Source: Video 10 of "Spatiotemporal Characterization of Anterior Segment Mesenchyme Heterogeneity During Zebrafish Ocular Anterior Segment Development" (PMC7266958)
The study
The authors use in situ hybridization, live imaging of transgenic reporter lines and single-cell RNA sequencing to study periocular mesenchyme cells, largely neural crest-derived, that enter the front of the eye (the anterior segment) in zebrafish embryos.

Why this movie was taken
It is the cell-tracking output for the sox10 reporter line (RFP in caption and methods, GFP in parts of the text), one of five lines tracked. Living, anaesthetised, PTU-treated embryos were mounted laterally and imaged by confocal microscopy at 28°C: 75 µm z-stacks, 3.5 µm steps, every 10 min for 24 h, within about 1-2 days post fertilization. About 25 cells per file were tracked by hand in FIJI, chosen from all four eye quadrants. Only coloured track lines on black are shown, with no fluorescence image; colours appear to tell tracks apart and are not markers. Single panel; no clock, scale bar, orientation or structure labels. The exact time window and interval per movie frame are not stated.

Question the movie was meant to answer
How do individual sox10 reporter cells move in the anterior segment over time, in path shape, direction and extent?

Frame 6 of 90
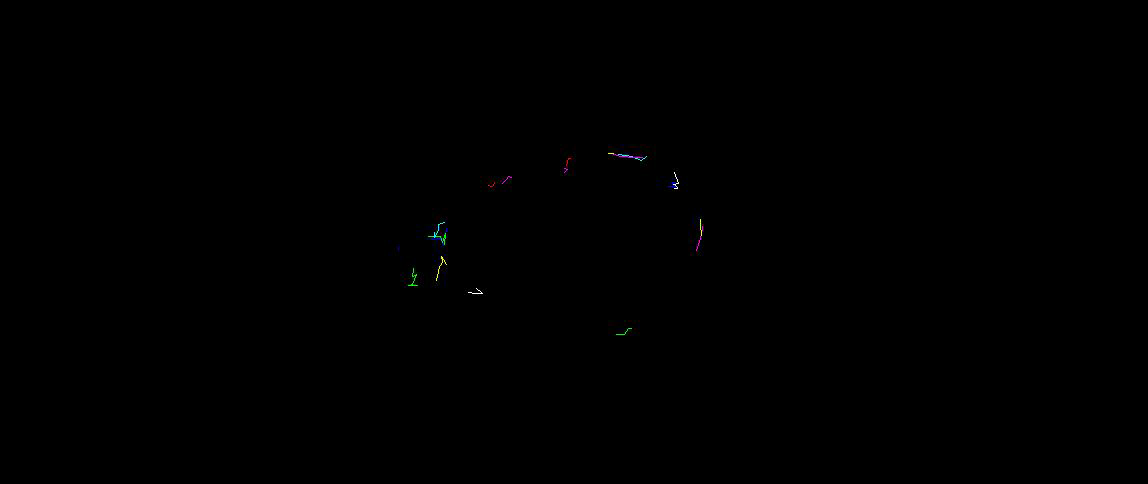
Each line is the path of one sox10-reporter cell, probably a neural crest cell of the periocular mesenchyme, the loose migratory population surrounding the optic cup. From other work, cranial crest reaches the eye from the dorsal neural tube, spreads over and around the cup, and crosses its rim into the space between lens and surface ectoderm. There it helps build corneal stroma and endothelium, iris stroma and the drainage-angle tissue. Such cells crawl by actin-driven protrusions, guided by contacts with neighbours, matrix and signals from the retina and lens. The tracking asks whether sox10-lineage cells colonise this space by direct inward migration, by circling the rim or by wandering.

At this early stage the tracked cells form an open ring, probably at the periphery of the eye, and no path enters the middle, presumably the region over the lens. That gap means only that no tracked cell has been there, since untracked cells are invisible. Movement already differs between cells: a few follow nearly straight paths along the ring, while others zigzag or double back, as if probing without a settled direction. None yet shows sustained inward travel. Whole-eye growth or embryo drift could contribute to these short displacements.

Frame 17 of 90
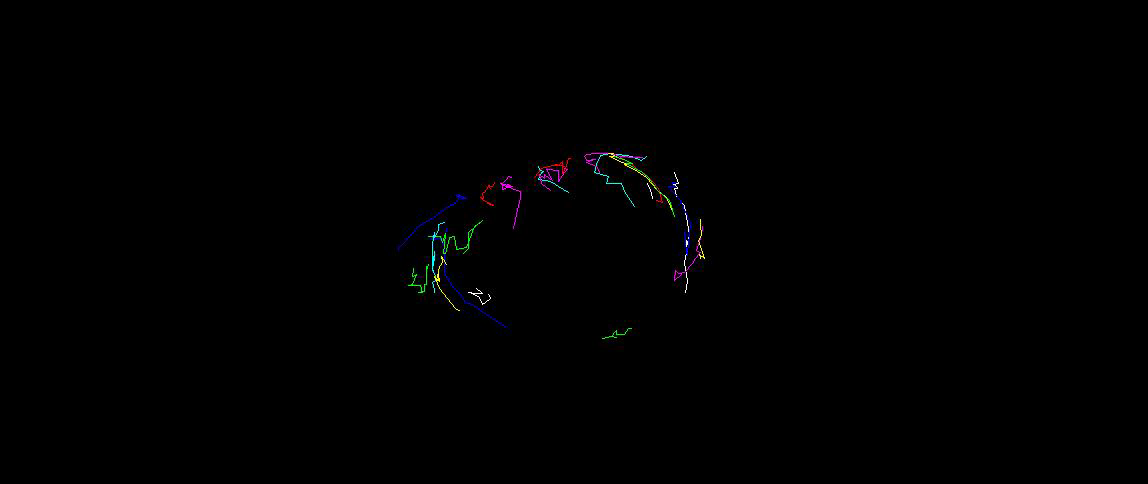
Most tracked sox10-lineage cells now migrate rather than probe, and their commonest route is around the ring. On opposite flanks, cells run along the curve toward the same end of the eye, which eye rotation cannot explain. Neighbours moving in other directions or staying local also weaken my earlier suggestion of whole-embryo drift. Two cells on one flank zigzag first, then make a long run along almost the same path. A few newly tracked cells also share nearly one path. They are probably following a common guide, such as the optic cup rim, matrix or a vessel, or each other; recently divided sisters are another possibility.

A minority now turn inward, some in steps and one abruptly after lingering, the first clear inward travel. One outlying cell runs diagonally toward the ring and then stalls, while others keep doubling back. This suggests that individual cells switch between searching and persistent crawling, perhaps as local contacts stabilise or break their polarity. The centre remains untracked.

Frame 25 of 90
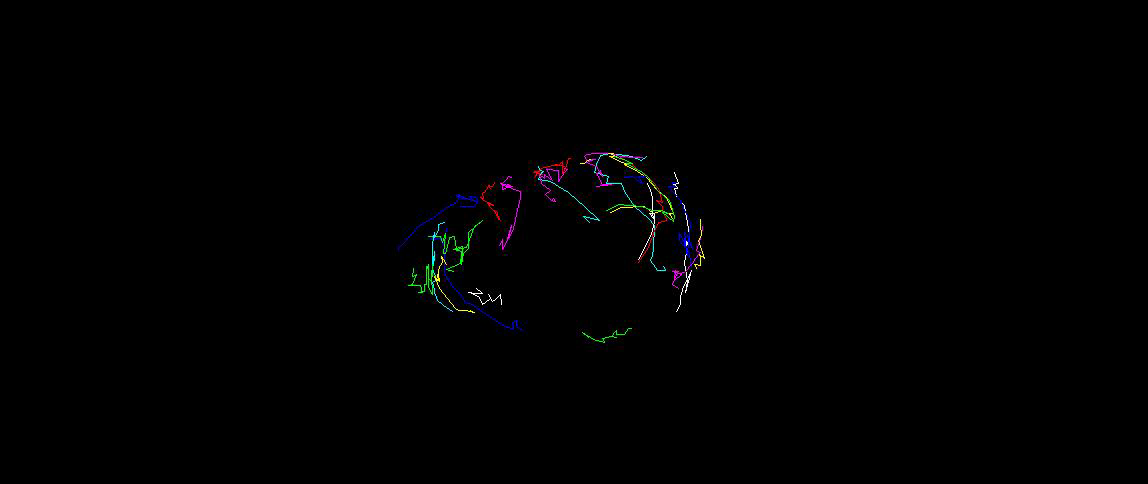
Inward migration now becomes a major behaviour, concentrated in one sector of the ring. Two sox10-lineage cells that had run together along the curve slow, turn back sharply, then sprint inward side by side. A third, which appears to have shared their earlier path, zigzags away and converges on a cell that started elsewhere; after a pause these two also move inward together. Since companions separate and unrelated starting points converge, sister cells alone cannot explain the shared paths, which favours a common substrate or cell-cell contact. Manual tracking of crowded cells could exaggerate the pairing.

Local probing before each sprint probably reflects protrusions being re-polarised toward a new cue. Nearby outer cells dither in place and one inner cell hooks back outward, so tissue drift is unlikely. Inward travel is also reversible: two other cells double back at their tips. On the opposite flank, cells still follow the ring, and the centre remains untracked.

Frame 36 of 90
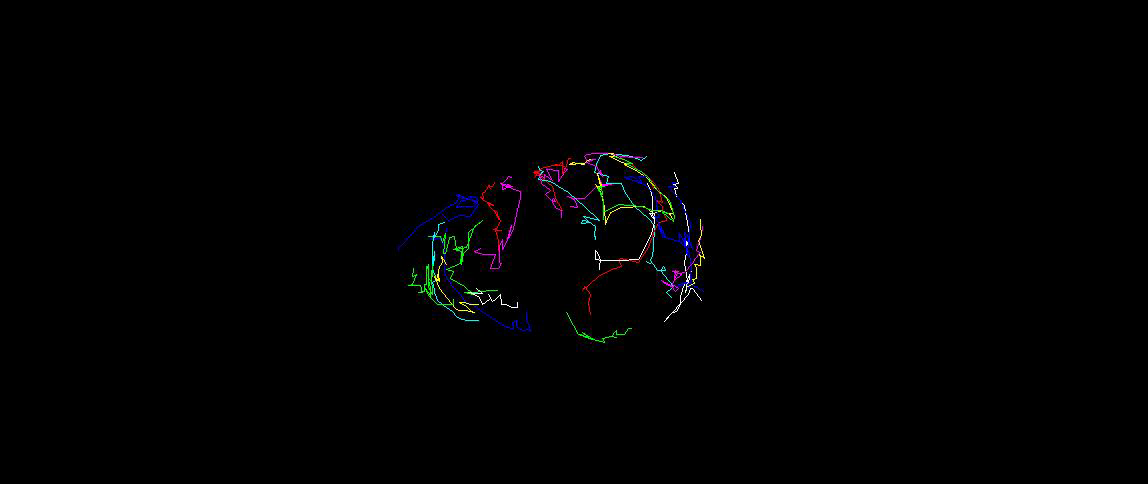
Inward migration now spreads to more of the ring but proves neither committed nor permanent. One pair of sox10-lineage cells ends its inward sprint, turns sharply and runs out together to a different part of the ring, where both linger, so that sprint was not lasting colonisation. The other pair separates: one makes a fast, nearly straight run toward the centre, then stalls and hooks locally. Its companion follows briefly, then veers along the inner margin on its own course. Separation shows the two can polarise independently. Long straight steps could also include tracking errors.

Near them, two cells head toward the outer flank, where others still dither. On the opposite flank, a cell that had long looped near the ring makes a sustained inward run, and another advances beside an earlier path, whose maker now hooks back. The lone cell at the far end of the eye also turns inward. These opposed movements again argue against tissue drift. Probably contact repulsion, or weak guidance near the lens, repolarises cells; the tracks cannot distinguish these. The untracked gap is now about half as wide as at frame 6, but its core remains untracked.

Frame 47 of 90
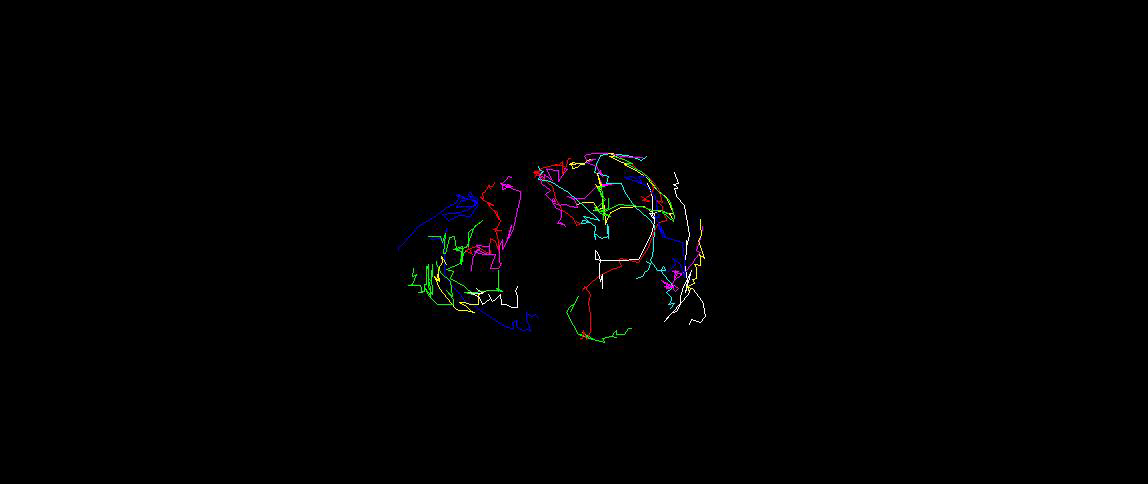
Most tracked sox10-lineage cells now trade long runs for short, repeatedly redirected steps, as if they are searching locally rather than following one strong cue. The clearest traveller carries on along the inner margin to a distant sector, then stalls and dithers where another cell passed earlier. That cell has already moved on and is bending back inward, so direct contact between them is an unlikely cause of the stall; shared matrix, or a lost cue, is a better guess.

The pair that ran back out has re-entered along its old route and then parted: one cell moves sideways while the other jitters. Outward retreat is therefore also reversible. Several cells on the opposite flank now step inward, while one turns back outward, so polarity still appears to be set cell by cell.

Two paths disappear when their tracks end, which is not evidence that those cells died. The core remains untracked.

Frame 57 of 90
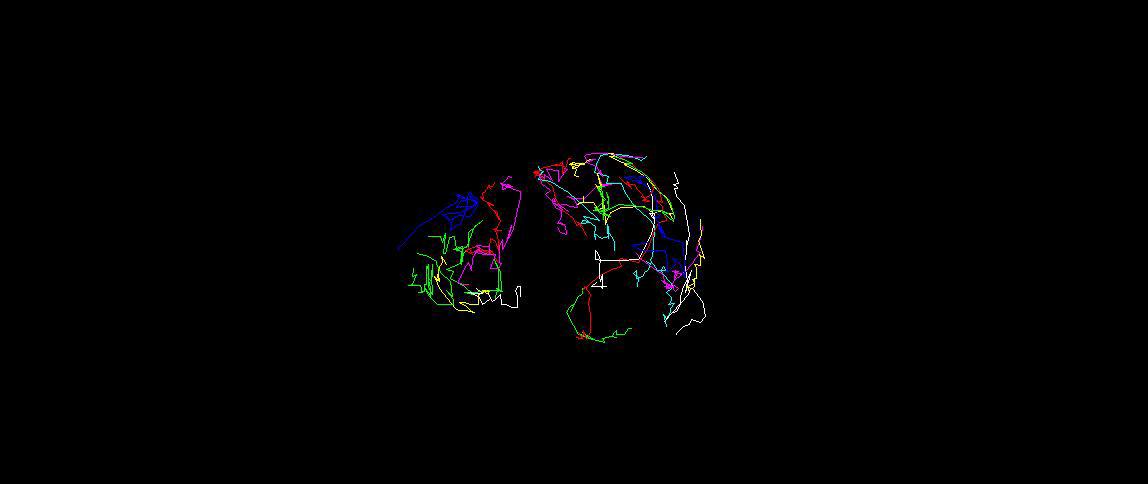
Local searching is not a final state for these sox10-lineage cells. On one flank, a cell that had dithered near the outer ring makes long, angular steps inward. A neighbour then leaves its own tangle and runs almost straight to nearly the same spot, where earlier cells had turned toward the centre. Repeated use of this spot by cells arriving at different times favours a lasting feature, perhaps matrix or a gap at the cup rim, although the second cell could be following the first.

On the opposite flank, movement remains reversible. One cell retraces a long excursion almost exactly, another shuttles over the same short stretch, and a third heads outward before starting back. Confinement by neighbours or a local track could explain this, but misidentified cells could also create such straight reversals. Two inner cells edge closer to the centre while another just jitters, so advance is slow and uneven. One long path vanishes when its tracking ends. The core remains untracked.

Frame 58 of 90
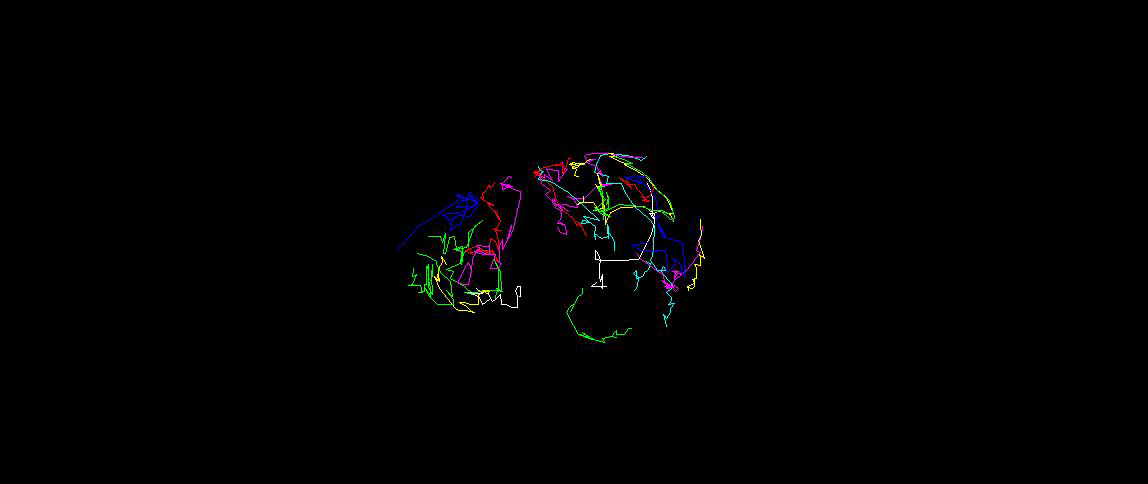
The surviving sox10-lineage cells barely advance in this interval, and their small moves still differ from cell to cell. On one flank, an inner cell that had been shuttling takes a short step toward the centre, while its near neighbour doubles back beside the path it has just made. Two cells so close together moving in different directions fit reversible, cell-by-cell polarity better than a shared tissue movement. Most others hold position.

The large change is in the record. Two of the longest paths disappear whole: the traveller that followed the inner margin to a distant sector, and a cell that had run along the outer flank. This is most simply the end of their tracking. Leaving the imaged depth, crowding, division or death could each end a track, and the lines cannot tell which. Losing these two makes the remaining population look more local than it was. The core remains untracked.

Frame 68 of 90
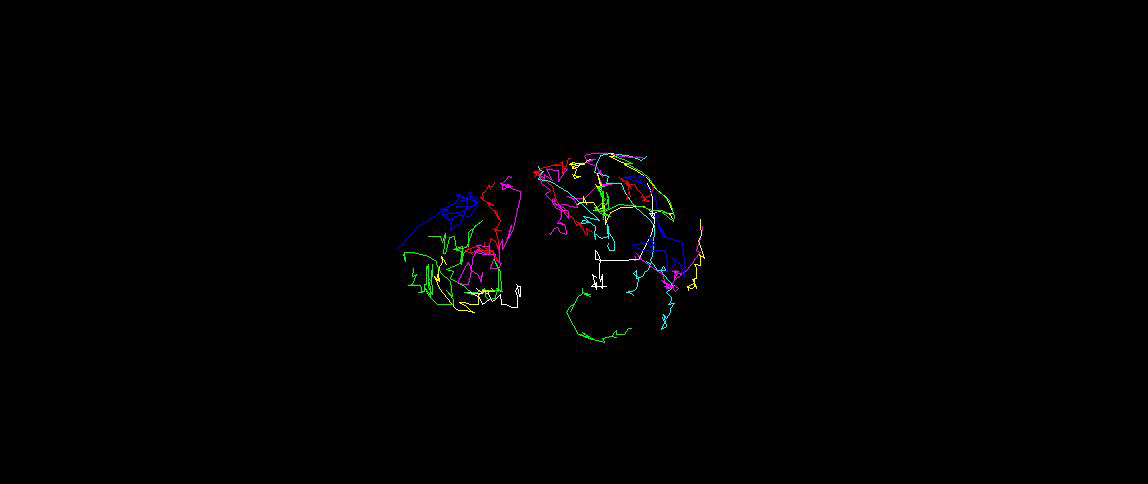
The sox10-lineage cells still crawl, but less: new path is added at about half the rate of the previous ten frames, although retraced steps are partly hidden under older lines. Most runs are short and soon turn back, and cells at the inner margin seldom build on their advances. One inner cell steps sideways, then hooks back on itself. Another, having climbed inward from the outer ring, turns sharply and then doubles back over a short stretch, while a third just jitters. No whole path disappears in this interval, and the few tracks lost just before it are too few to account for such a drop, so the surviving cells have probably slowed.

Advance has not stopped: a cell that had been looping leaves its loop and moves into the edge of the gap, and one on the opposite flank takes a few inward steps. Nearby, an outer cell runs outward and then turns sharply, so direction is still set cell by cell.

Repeated turning near the margin could mean a weakening cue, crowding by untracked cells, a physical limit near the lens, or cells beginning to settle; paths alone cannot distinguish these. The core remains untracked.

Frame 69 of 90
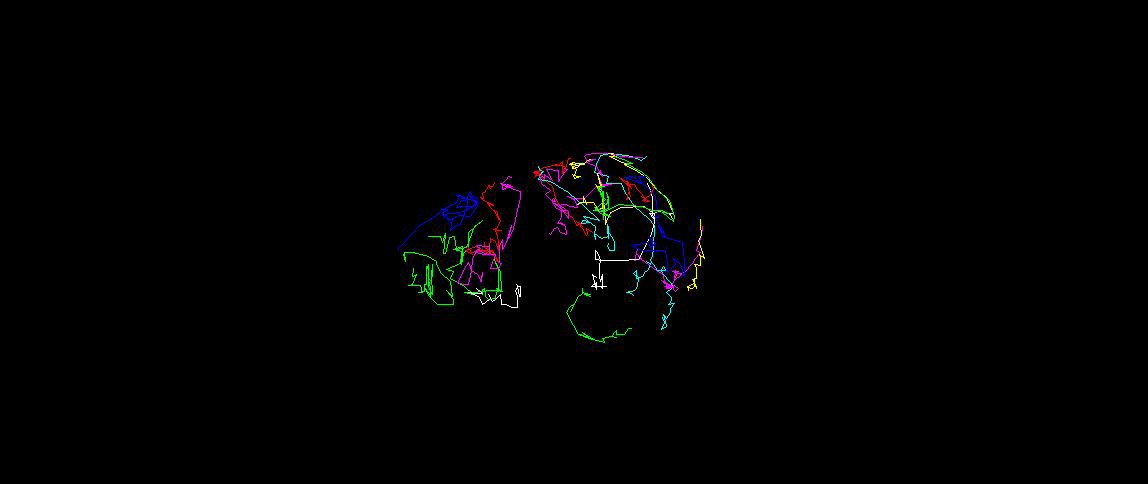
The sox10-lineage cells hardly move in this interval. Nearly every path keeps its shape, with at most a small step by one cell on the flank opposite the loss, so the slow, local behaviour of the previous note continues.

The main change is the loss of one cell from the record. Its whole path, which linked the outer flank to the inner margin through long runs broken by knots of local turning, vanishes at once while neighbouring paths stay. The simplest reading is that its tracking ended, and nothing here shows that it died. Besides leaving the imaged depth or being lost in a crowd, the cell may have become too dim to follow. In other work, zebrafish crest cells switch off sox10 once they have entered the eye, and only leftover reporter protein marks them until about 48 hours after fertilisation (PMC7323998). Fluorescence also falls to about a third in this study's companion recording of the line, though bleaching or depth could contribute to that.

Its loss removes evidence that cells on this flank can combine searching with long-distance travel. The core remains untracked.

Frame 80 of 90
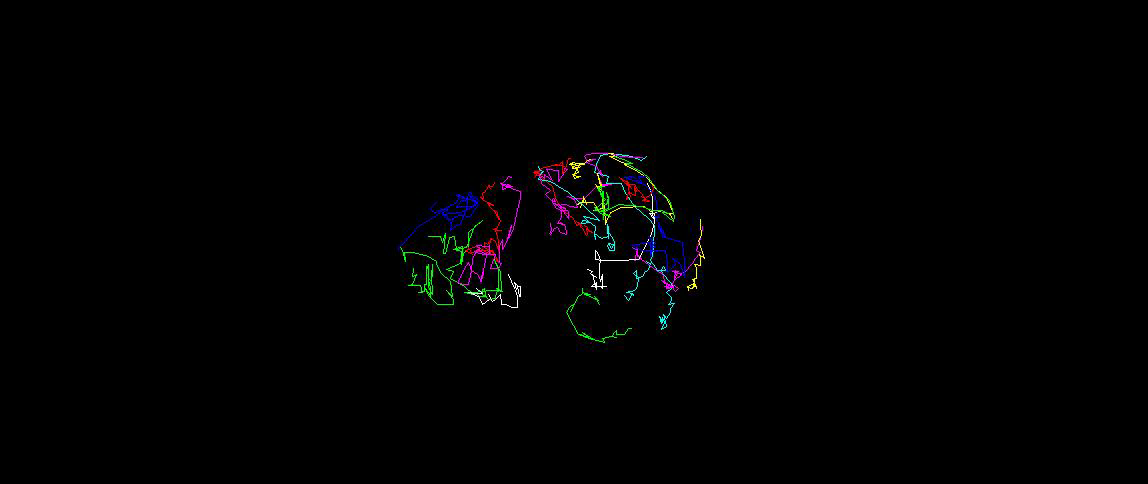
The sox10-lineage cells remain motile but mostly circle or jitter in place, with no path lost this time, so the local behaviour is not a product of tracks ending. One cell at the inner margin winds its hook into a tight knot, and another on the same flank turns through a small loop. They probably keep forming protrusions without one direction winning.

A few cells still make directed moves, in conflicting directions. The cell that earlier sprinted toward the centre creeps slightly farther into the gap. Late in the interval a jittering cell on the opposite flank also breaks away, but it runs along the inner margin and slightly away from the core. Near the latter, another cell makes one of the longest moves of the interval, running back beside its own path, while a cell that had followed a wide arc takes one early step away from the centre and then stalls. Such uncoordinated moves again fit independent polarity better than tissue drift.

Settling, crowding or weak guidance could all explain this, but persistent turning shows these cells have not stopped. The core remains untracked.

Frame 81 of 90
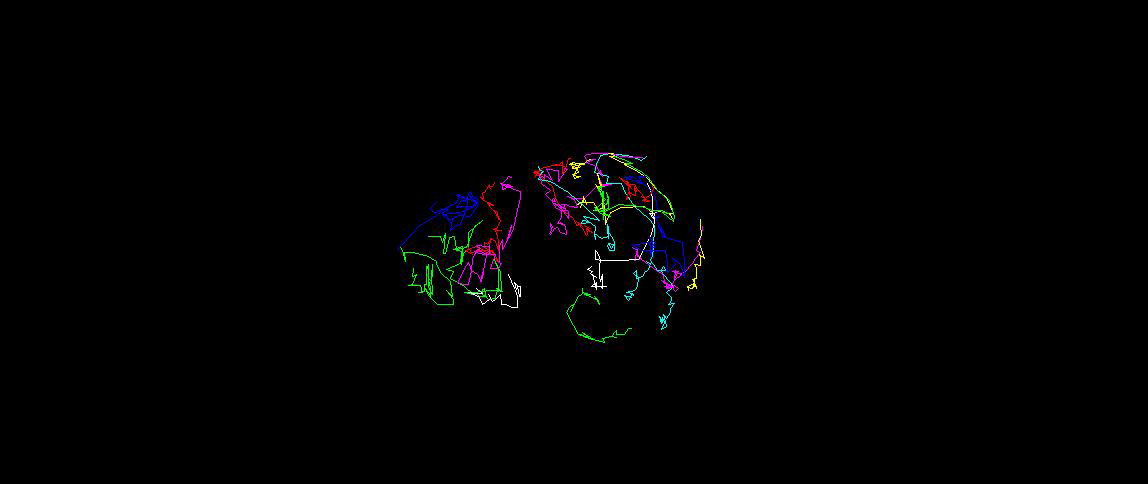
The sox10-lineage cells continue to reorient locally, and even the most persistent inward traveller wavers. The cell that had crept farther into the gap now takes one short step that turns sharply back from its leading direction, giving up a little of its advance. On the same flank, the cell that had been turning through a small loop crosses back over it, adding to a tangle with almost no net travel. At least three cells in the neighbouring sector take steps just as small. Most other paths are unchanged, and none is lost.

These cells are therefore still motile, probably extending competing protrusions with no stable front. The turn at the gap's edge fits weak guidance or a physical limit near the lens, but one step this small could also be hand-tracking error, so it does not show a lasting retreat. Because most cells stay put, tissue drift is unlikely. The core remains untracked.

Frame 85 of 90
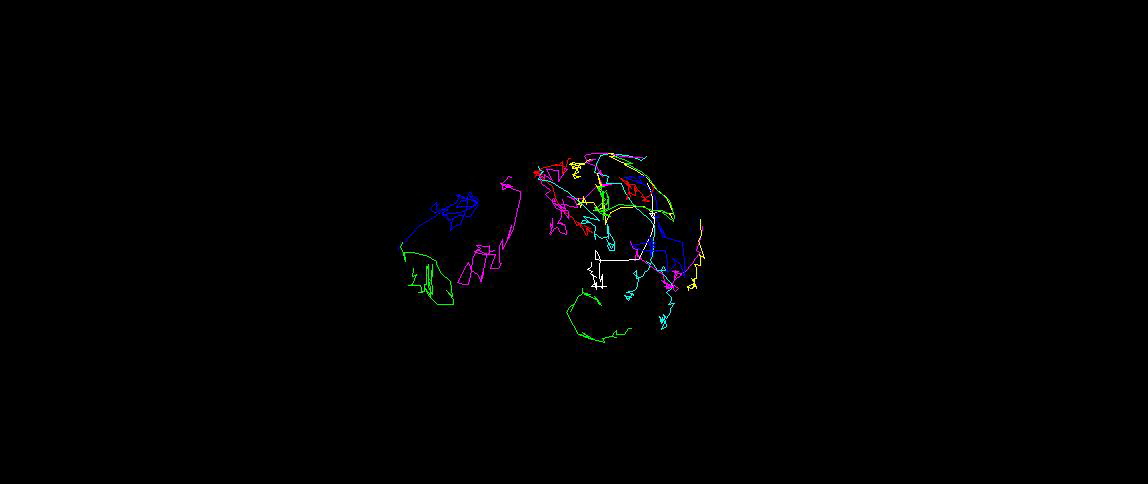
The remaining sox10-lineage cells still make small, uncoordinated steps. On the flank losing tracks, an outer cell closes a small loop within its long-standing tangle, and a neighbour jogs briefly sideways. On the opposite flank, one cell steps away from its knot and the former inward sprinter adds another short step near the gap. These moves again suggest weak, unstable polarity rather than settling.

The larger change is that one flank loses at least three cells from the record, one after another. Their whole paths vanish, including those closest to the gap, while neighbouring paths stay intact. The gap therefore looks wider only because evidence was removed; no cell is seen retreating. Staggered loss argues against a sudden shift of the embryo and fits separate track endings. Crowding, sinking below the imaged depth or fading reporter are possible causes, and nothing here shows death. The few cells left make this flank a poor sample of inward migration. The core remains untracked.

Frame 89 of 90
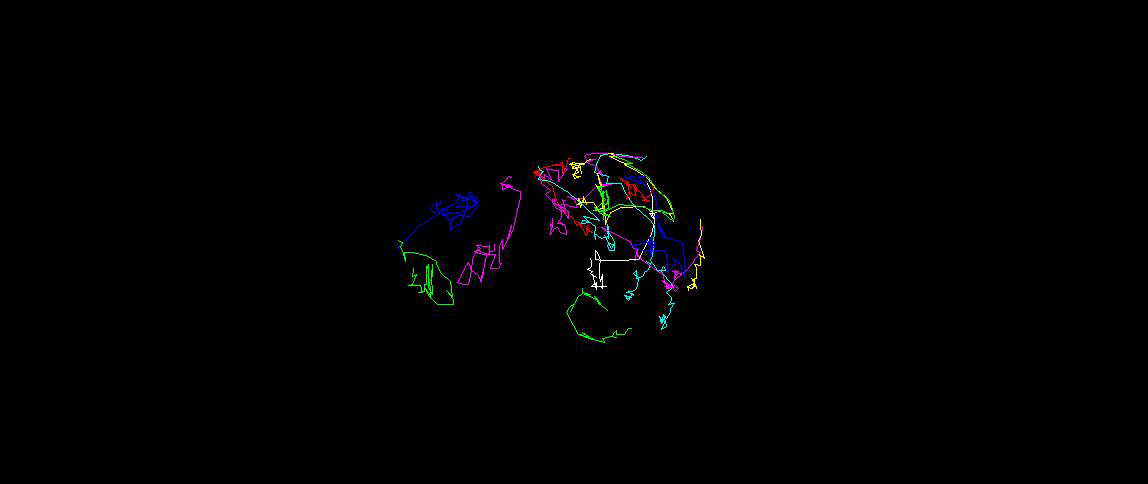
Directed migration is still possible this late: one sox10-lineage cell leaves a long spell of local turning and sprints. This is probably the cell that earlier left an outer tangle for the spot where others had turned inward. Within about one frame it makes a nearly straight run obliquely inward, about as long as the single steps of the early inward sprints, across space that earlier inner paths had enclosed but not entered. It then stops with a small hook, beside the looped path of another cell. Its lingering therefore did not mean settling, and my emphasis on weak, unstable polarity was too general. The earlier inward sprinter left the same spot on a different heading, so the spot may be a branching point rather than the start of one fixed track. A jump this abrupt could also be a tracking switch between cells.

Elsewhere, one cell takes a small outward step, and another late on extends its arc. Most others hold still and no path is lost, so tissue drift is unlikely. The core remains untracked.

